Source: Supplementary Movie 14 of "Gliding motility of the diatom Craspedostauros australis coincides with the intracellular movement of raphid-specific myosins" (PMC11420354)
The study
The authors work with the raphid diatom Craspedostauros australis, a single-celled alga with a silica cell wall that glides on surfaces. They tag actin and four myosins found only in raphid diatoms (CaMyo51A-D) with GFP and compare their behaviour inside living cells with the movement of the cell itself.

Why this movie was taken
It is one of several examples of how a tagged myosin behaves in cells in different motility states. The cell expresses CaMyo51D-GFP and is on a coverslip, imaged by TIRF microscopy, which shows only what lies close to the glass. Upper panel: GFP (green) with chloroplast autofluorescence (magenta), which is used to track the cell's position. Lower panel: GFP channel only (grey), registered so that the cell's own movement and rotation are removed. Images were taken every 100 ms; the printed clock runs from 0.0 to 50.0 s. Scale bar 5 µm.

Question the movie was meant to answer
Does the CaMyo51D-GFP signal move relative to the cell, and if so in which direction in each half of the cell, and how does this compare with the cell's own movement?

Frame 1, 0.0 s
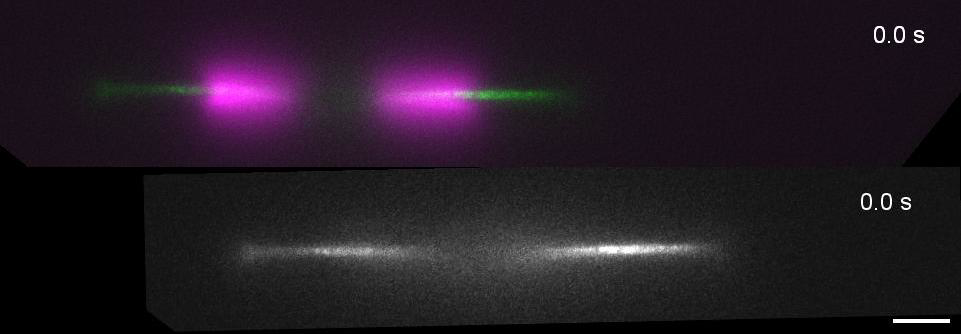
The subject is a single *Craspedostauros australis* cell, roughly 40 µm long, lying with a raphe against the glass. The raphe is a slit through the silica wall, interrupted at the cell's middle, and in raphid diatoms actin bundles run beneath it. In the prevailing model, myosins walking on this actin pull on membrane-spanning proteins linked to adhesive mucilage strands that pass through the slit (PMC13056149). Because the strands grip the substrate, motors travelling one way would push the cell the other way. The movie tests whether CaMyo51D behaves like such a motor, and whether its direction in each half matches or opposes the glide.

At the start, CaMyo51D-GFP is concentrated into two narrow, nearly collinear tracks, one per half, extending past the chloroplasts toward the poles, as expected for motors along the raphe actin. Between the tracks, around the cell centre, only diffuse signal remains, probably cytoplasmic motor or out-of-focus light. One half is brighter, with a dense stretch midway along its track, while the other is fainter and grainier. That could mean unequal motor loading, but also that one half sits closer to the glass or in a brighter part of the illuminated field. The uneven intensity offers features to follow, but one frame cannot show whether the cell or its motors are moving.

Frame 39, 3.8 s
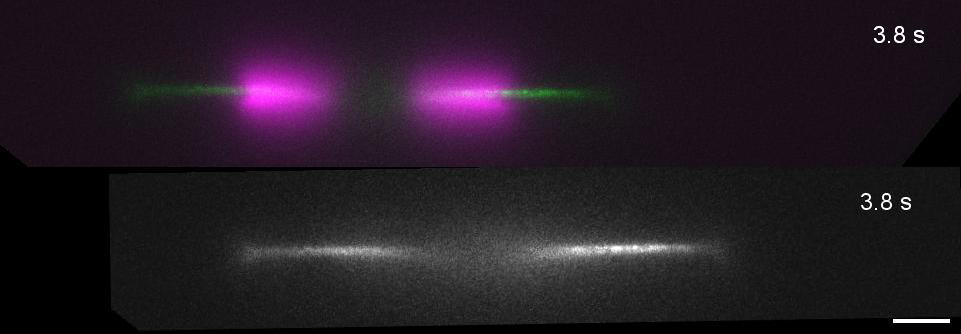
CaMyo51D is already moving within the cell. In the leading half, the one with the brighter track, clusters run steadily from near the pole toward the cell centre at about 1.1-1.5 µm/s relative to the cell, opposite to the glide. In the prevailing model this is the direction that drives the cell forward. The dense stretch loosens into a grainier line as these clusters pass through it.

In the trailing half, a few faint clusters also move toward the cell centre, here with the glide, until about 2.4 s. One then runs back toward the trailing pole at roughly 2-2.5 µm/s. Motors in this half can therefore travel either way along the track, which fits actin of mixed polarity, opposing motor types or attachment to something else that moves.

Meanwhile the cell glides about 3 µm and speeds up, from roughly 0.6 µm/s in the first half of the interval to about 1.05 µm/s in the second. Both tracks keep their ends relative to the cell, as expected if the actin is fixed to it, so the motion belongs to the motors. Net traction is rising, perhaps as more strands engage; the strands are not visible.

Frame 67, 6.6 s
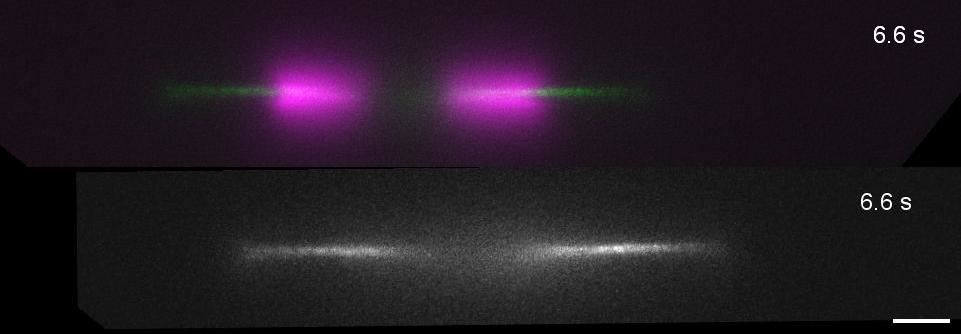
CaMyo51D keeps streaming rearward in the leading half, from near the leading pole toward the cell centre at about 1.3-1.5 µm/s relative to the cell. The profile of the track hardly changes because new clusters enter near the pole as others fade inward, so a steady layout hides a steady flux. With the cell moving forward at about 1 µm/s, these motors drift only slowly over the glass, as expected if many are held by strands gripping it.

The trailing half is less orderly. A faint cluster continues rearward until about 5 s, stops 3-4 µm short of the trailing pole, and at about 6 s a cluster leaves the same place toward the cell centre at more than 2 µm/s. This is probably the same material reversing, which suggests motors of opposite direction acting on it in turn.

The cell meanwhile holds a near-steady run, covering about 2.9 µm in 2.8 s, with a modest dip from about 1.2 to 0.9 µm/s near the time of the trailing-half turn. One such coincidence does not show that the turn slowed the cell.

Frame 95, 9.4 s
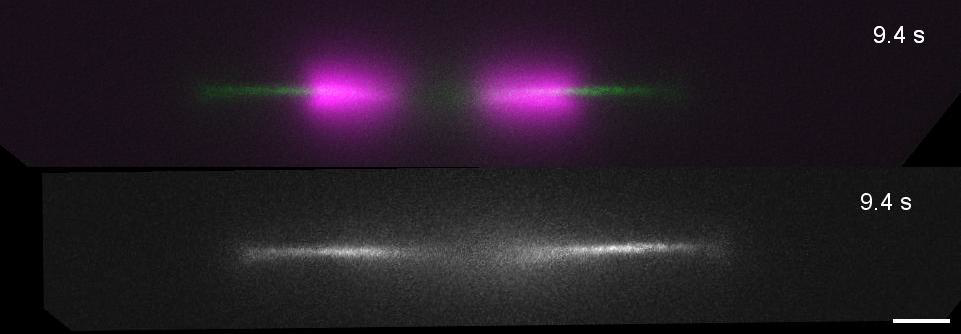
The two halves of the cell now carry CaMyo51D in opposite directions, both from the pole toward the cell centre. In the leading half the clusters run rearward at about 1.3-1.75 µm/s relative to the cell. In the trailing half a cluster that set off at about 6 s covers some 4 µm inward at about 2.4 µm/s, and a second follows on a parallel course about a second later, so motion there now goes with the glide.

In the prevailing model only the leading-half motors would push the cell forward; those in the trailing half would pull it back if they were coupled to strands on the glass. Yet the cell is fast, covering about 3 µm in 2.8 s and rising from roughly 0.9 to 1.25 µm/s. The few trailing-half clusters are therefore probably carrying little load, or are not attached to the substrate.

The opposite senses in the two halves also exclude a simple error in removing the cell's own motion, which would shift both halves the same way.

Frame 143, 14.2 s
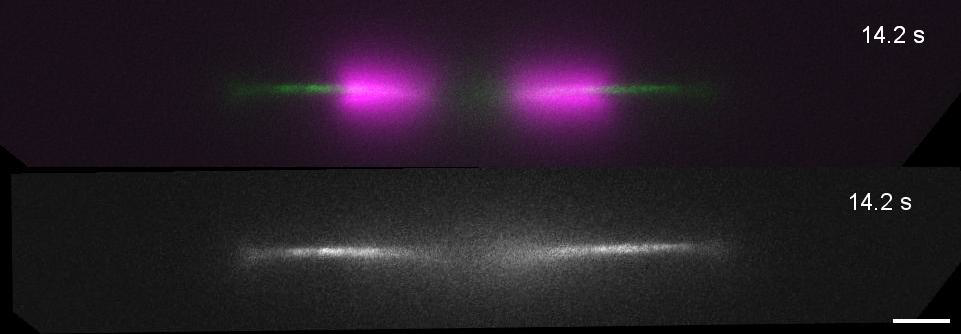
CaMyo51D starts streaming inward in strength in the trailing half. From about 10 s bright clusters appear 1-5 µm inside the trailing pole and move toward the cell centre, with the glide, at roughly 0.6-1 µm/s relative to the cell. Their entry makes the track brighten just beyond the chloroplast, so the dense stretch looks as if it had moved outward, although every cluster that can be followed is moving inward. In the leading half the rearward stream continues at about 1.4 µm/s in the outer part and about 1 µm/s nearer the centre.

As this trailing stream builds, the cell loses pace without stopping. It covers about 2.8 µm in 4.8 s, falling from roughly 0.9 µm/s to about 0.4 µm/s after 11 s. Motors in the two halves now run toward each other, and in the prevailing model they would pull the cell in opposite directions, so a tug-of-war is a reasonable reading. It is not proven: forces and strands are unseen, and clusters were already moving inward in the trailing half while the cell was still fast.

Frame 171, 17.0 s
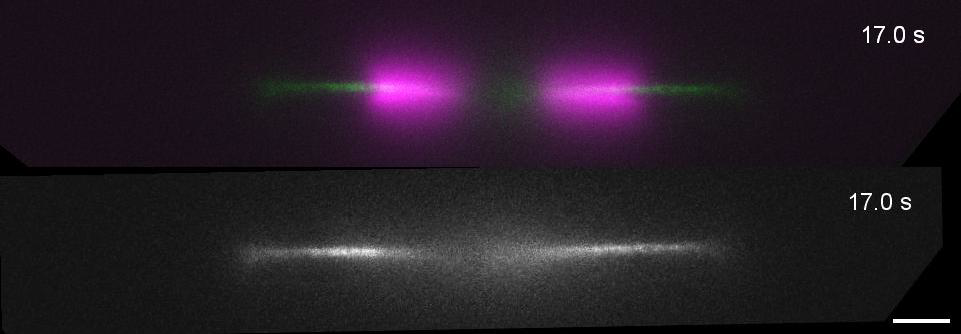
CaMyo51D travels inward along the trailing track and gathers beside and over the outer edge of the chloroplast. The brightest cluster, which was 4-5 µm inside the pole at 11 s, reaches this place by about 16.5 s, having moved some 6-7 µm and sped up on the way; outer clusters behind it move at about 1.3 µm/s or more. The inward shift of the dense stretch is therefore motor transport continuing in one direction, not the undoing of an outward one.

In the leading half the stream still runs rearward, at about 1.2-1.5 µm/s, and a bright cluster sets off inward from near the leading pole at about 16.3 s.

The cell recovers at the same time, covering about 2.7 µm in 2.8 s at close to 1 µm/s. It speeds up although the trailing motors are moving faster with the glide, the direction that should hold it back. So the trailing stream does not act as a simple brake; perhaps its motors have lost their grip on the glass and so run freely. That is a guess, since attachment is not visible.

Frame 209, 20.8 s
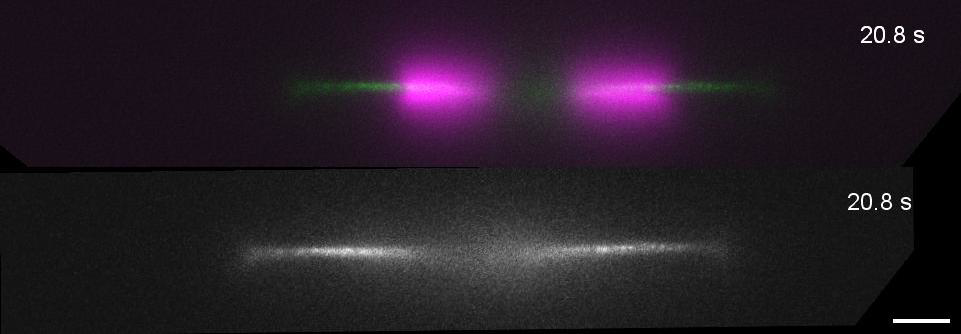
CaMyo51D in the leading half gives the clearest run so far. The bright cluster that left the region near the leading pole at about 16.3 s moves rearward through the track, starting at about 2 µm/s and slowing toward 1 µm/s as it nears the chloroplast. It has covered more than 8 µm by 20.8 s, against the glide, and fainter clusters follow behind it. The slowing could mean more load, crowding, or a different set of motors nearer the centre.

In the trailing half clusters keep moving inward with the glide at roughly 1 µm/s, though less distinctly near 18-20 s, and the pool extends farther over the chloroplast. Both halves thus deliver motor from pole to centre, in opposite senses relative to the glide.

The cell loses about half its speed, from roughly 1.0 µm/s before 18.3 s to about 0.5 µm/s afterward, covering about 2.6 µm. The outer leading motors are fast in this phase, at about 2 µm/s, so motor speed alone does not set cell speed. Motors passing quickly over the glass while the cell slows suggest weak coupling through the strands, or greater resistance.

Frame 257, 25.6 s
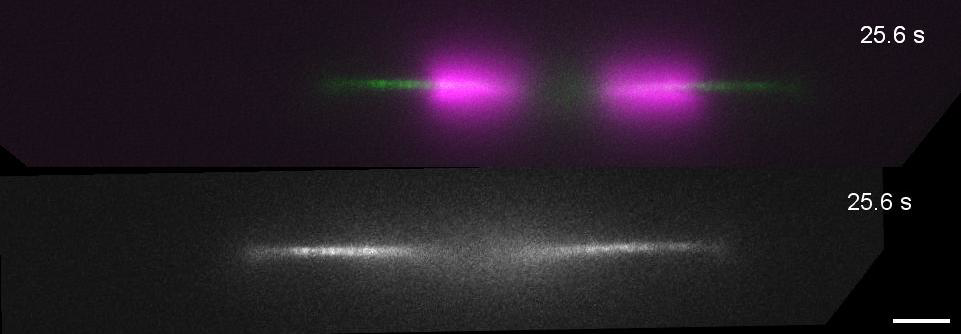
CaMyo51D keeps flowing from pole to centre in both halves while the cell slows. In the leading half, new clusters leave the region near the pole at about 2 µm/s and drop to about 0.7-1.1 µm/s in the inner part of the track. The bright patch there fades as its cluster moves on inward and disperses, so its loss does not weaken the case for transport.

In the trailing half, fresh clusters enter from near the pole after 20 s and move inward with the glide, at first at about 1.5 µm/s and then at only 0.4-0.6 µm/s by 25 s. They queue 4-6 µm inside the pole, which makes the dense stretch reach farther outward without any outward motion.

The cell covers about 2.7 µm in 4.8 s, at roughly 0.75 µm/s until 22.4 s and about 0.45 µm/s afterward. Inner leading motors and trailing motors slow together with the cell. A shared cause, such as greater load or resistance on all of them, would explain this, but so would a general fall in motor activity.

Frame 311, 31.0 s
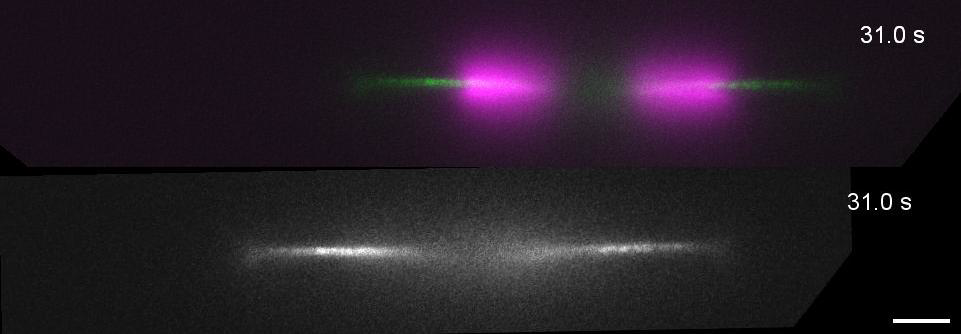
CaMyo51D clusters that had queued in the outer trailing track close up and then run inward. They creep toward the cell centre at about 0.5-1 µm/s until about 29 s and pack into the compact, bright segment just outside the chloroplast; from about 29 s a bright cluster breaks out of it and moves some 5 µm inward, over the chloroplast, at about 1.8 µm/s. This is transport with the glide, and the inward shift of the segment's outer limit follows from it.

In the leading half a fresh, dense group of clusters enters from near the pole at about 26 s and moves rearward, at roughly 2 µm/s in the outer part and about 1 µm/s farther in. The grainy stretch toward the leading pole is this new supply arriving, not motors carried forward.

The cell stays slow and even, covering about 2.7 µm in 5.4 s at roughly 0.5 µm/s without pause or reversal. Relative to the glass, leading motors therefore slip rearward while trailing ones move forward faster than the cell, as might be seen if opposing teams were working and only partly gripping.

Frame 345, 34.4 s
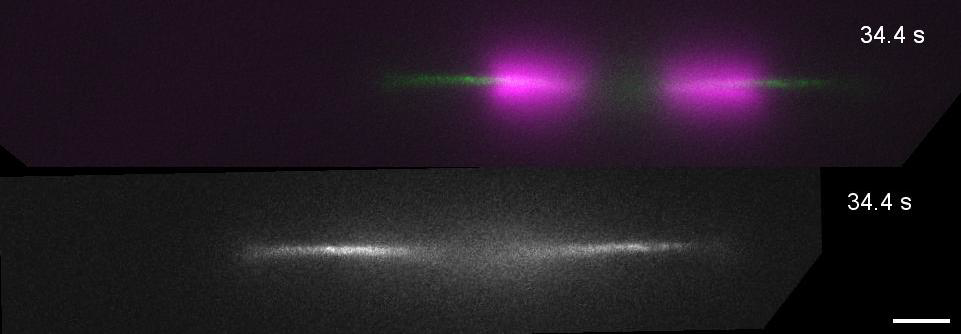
CaMyo51D continues to stream toward the cell centre in both halves as the cell regains drive. In the leading half, rearward motion is about 1.4-1.7 µm/s in the outer track, and in the inner part it rises from below 1 µm/s to about 1.4 µm/s or more, at about the time the cell speeds up. With the cell going forward at nearly 0.9 µm/s, these inner motors slip only slowly over the glass. That is what the prevailing model predicts for motors pulling on gripping strands.

In the trailing half, the compact segment disperses because its clusters move on inward, with the glide, quickening from about 0.6 to about 1.6 µm/s. It loosens through transport rather than through release alone.

The cell covers about 2.6 µm in 3.4 s, at roughly 0.5 µm/s until 32 s and about 0.9 µm/s afterward. The acceleration thus does come with a motor change, faster flow in both halves, although only the leading half flows in the propelling direction. Released resistance could speed the cell and the motors together, so the order of cause is unknown.

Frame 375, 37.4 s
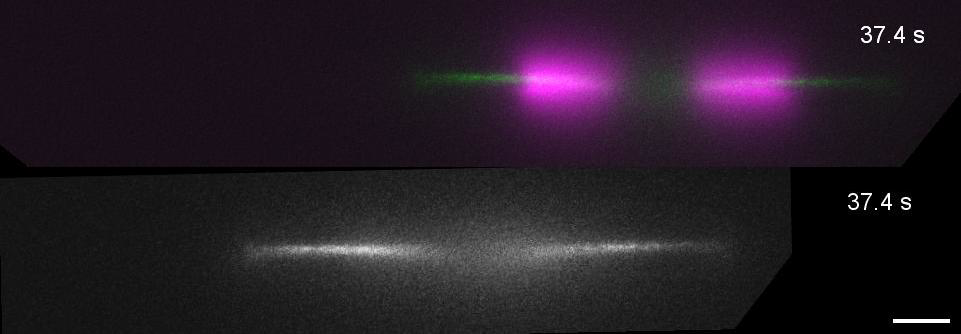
CaMyo51D streams rearward in the leading half at about 1.3-1.4 µm/s along most of the track, one of its most uniform phases. Distinct clusters can be followed for several micrometres from near the pole toward the centre. Faint signal in the outermost track belongs to new clusters entering there, while the middle dims as earlier ones pass inward.

In the trailing half the bright group moves on inward over the chloroplast at close to 1.8 µm/s, and a new set appears near the pole from about 35.5 s and starts inward at 0.5-1 µm/s. Old clusters gone inward plus new ones at the outer end make the dense stretch look longer toward the pole. The motors themselves still run with the glide, so they do not switch to a propelling direction here.

The cell covers about 2.7 µm in 3.0 s. It stays fast, near 0.9-1.1 µm/s until about 36.5 s, then drops toward 0.6 µm/s. While it is fast its speed is not far below that of the leading motors, so those motors nearly hold their place over the glass, as expected of a driving team.

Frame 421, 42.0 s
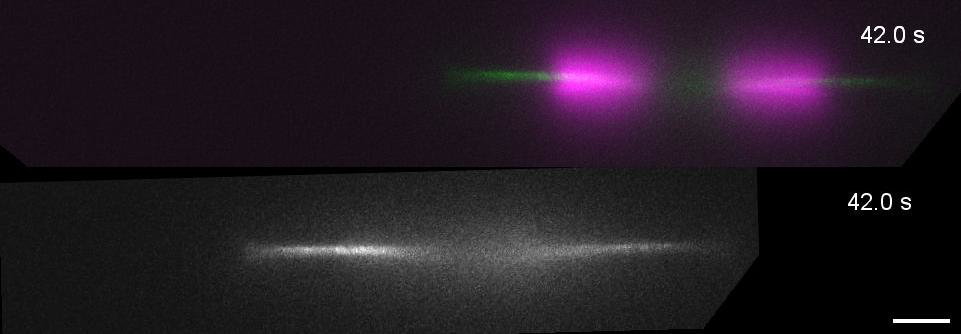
CaMyo51D keeps its two converging streams. In the leading half, now the fainter one, rearward clusters move at about 1.5 µm/s in the outer track and about 1.0 µm/s farther in. In the trailing half, clusters that entered near the pole move inward with the glide, some at about 1-1.5 µm/s near 38-39 s, while others hold 4-5 µm inside the pole and creep at about 0.6-0.8 µm/s by 41 s. The dense stretch therefore shifts inward through continuing transport, renewed from the pole, rather than by undoing an earlier outward spread.

The cell covers about 2.9 µm in 4.6 s, at roughly 0.8 µm/s until 40 s and about 0.4 µm/s afterward. The outer leading motors do not slow with it, so they now pass rearward over the glass at about 1 µm/s. This suggests that they have lost much of their grip on the substrate, or that something else resists. Trailing motors pulling the other way could be part of that resistance in the prevailing model, but they were moving the same way while the cell was faster.

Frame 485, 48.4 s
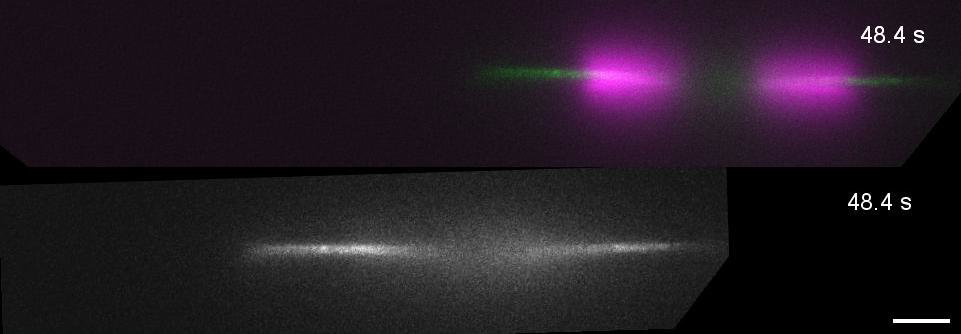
The cell nearly stalls while CaMyo51D keeps moving, which separates motor motion from cell motion most clearly. Until 46.3 s the cell creeps at about 0.2 µm/s, yet leading-half clusters still run rearward at about 1.2 µm/s in the outer track and 0.6-1.1 µm/s farther in, and trailing-half clusters still run inward at about 0.8-1.2 µm/s. The motors move past an almost stationary cell, in opposite directions in its two halves, with near-equal speeds. A balance between opposing teams would fit, as would motors that are mostly uncoupled from the glass.

The cell then regains drive in the same direction, reaching roughly 0.6 and finally 1.1 µm/s and covering about 2.65 µm in all. From about 46 s the inward motion in the trailing half becomes slower and hard to resolve, while the rearward stream in the leading half goes on at about 1-1.3 µm/s. Weaker opposition from the trailing half could have released the cell, but letting go of resisting strands could do the same, and the trailing signal may simply have become too even to follow.

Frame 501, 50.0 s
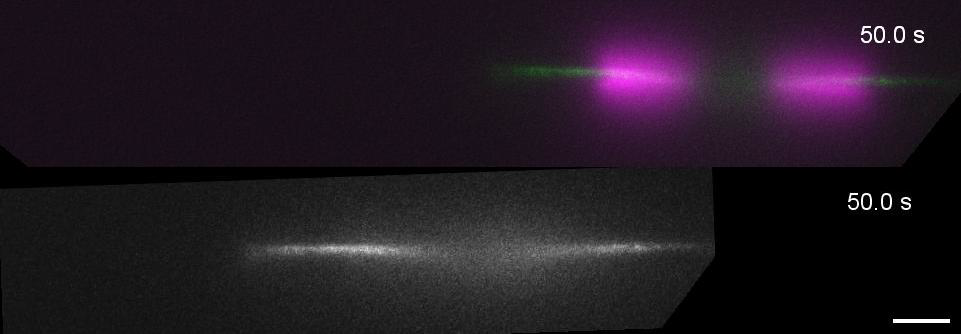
CaMyo51D ends the movie still streaming rearward in the leading half, from near the pole toward the centre at about 1.1-1.2 µm/s relative to the cell. In the trailing half the signal is more even and its clusters only creep inward, at about 0.4 µm/s, close to the limit of what can be resolved. The cell still glides the same way, but its burst is fading: it covers about 1.2 µm in 1.6 s, at roughly 1.1 µm/s until 48.9 s and then about 0.6 µm/s.

Over 50 s the cell glides about 34.6 µm without reversing, while CaMyo51D moves mainly from both poles toward the centre. That is against the glide in the leading half throughout, and with it in the trailing half for most of the movie, apart from an early poleward run at about 2.4-5 s. The tracks stay in place because motors keep entering near the poles and fading nearer the centre. The leading stream has the direction expected of a driving motor. The trailing stream has the opposite one, so it either resists, carries little load, or is moved by other motors.

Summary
In the prevailing model of raphid diatom gliding, myosins walk on actin bundles beneath the raphe and pull adhesive strands that grip the glass, so motors moving one way push the cell the other way. Here a single *C. australis* cell glides about 34.6 µm in 50 s, always in the same direction. Its drive is uneven: it reaches about 1.2 µm/s within the first 10 s, weakens near 13 s, after 22.4 s and most strongly at about 42-46 s (near 0.2 µm/s), and recovers each time.

Throughout, CaMyo51D stays in two tracks, one per half, whose ends keep their place in the cell. Within these fixed tracks the motor streams: clusters appear near each pole, travel several micrometres toward the cell centre and fade beside or over the chloroplast. The steady outline of the tracks hides this continuous flow.

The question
Yes, CaMyo51D moves relative to the cell, mainly from the poles toward the centre in both halves. In the leading half this is rearward, against the glide, at all times, at a typical 1.5 µm/s in the outer track (about 1.2-2.3 µm/s) and 1.1 µm/s farther in. In the trailing half it runs with the glide at about 0.5-1.5 µm/s, strongly from about 10 s to 46 s. Earlier that half is mixed: inward until about 2.4 s, a poleward run until about 5 s, then inward again from 6 s. After 46 s its motion is hard to resolve.

The cell therefore moves as the leading-half motors would push it. The trailing-half motors would push it back if they gripped the glass. The streams do not stop when the cell nearly does, and the cell can be fast while the trailing half flows inward, so motor direction alone does not set cell speed. Opposite flow in the two halves cannot come from error in removing the cell's own motion. In another CaMyo51D cell gliding smoothly (Movie 6), flow is rearward in the front half and mostly, though weakly, rearward in the back half; in a nearly still cell (Movie 15), it is at first mainly outward in both halves.

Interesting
1. Converging streams may be a tug-of-war that one half wins. Opposing movement of three raphid-specific myosins has been linked to pauses or very slow movement (PMC13056149), but this cell mostly glides on. Either the trailing motors carry little load or they resist and are overcome. Confidence is high in the directions, low in the mechanism. Imaging the contact of each raphe branch with the glass together with the motor would test it, since cells can lift one branch off (PMC13056149).

2. Leading motors slow from about 2 to 1 µm/s on their way inward, and in the inner leading track they move faster when the cell does (rank correlation about 0.6), whereas the outer ones show no such link. Inner motors may be those coupled to gripping strands, so they nearly hold their place over the glass in fast phases. Confidence is moderate in the correlation, low in the cause. Labelled strands or beads on the raphe would show whether motors and strands move together.

3. The brighter half switches from leading to trailing near 15-16 s, but this is probably not motor redistribution. Signal in both halves follows much the same curve against position in the illuminated field, brightest near its middle, so the cell gliding across uneven light explains most of it. Confidence is moderate; tilt may add to it, and a membrane marker in the same cell would separate the two.

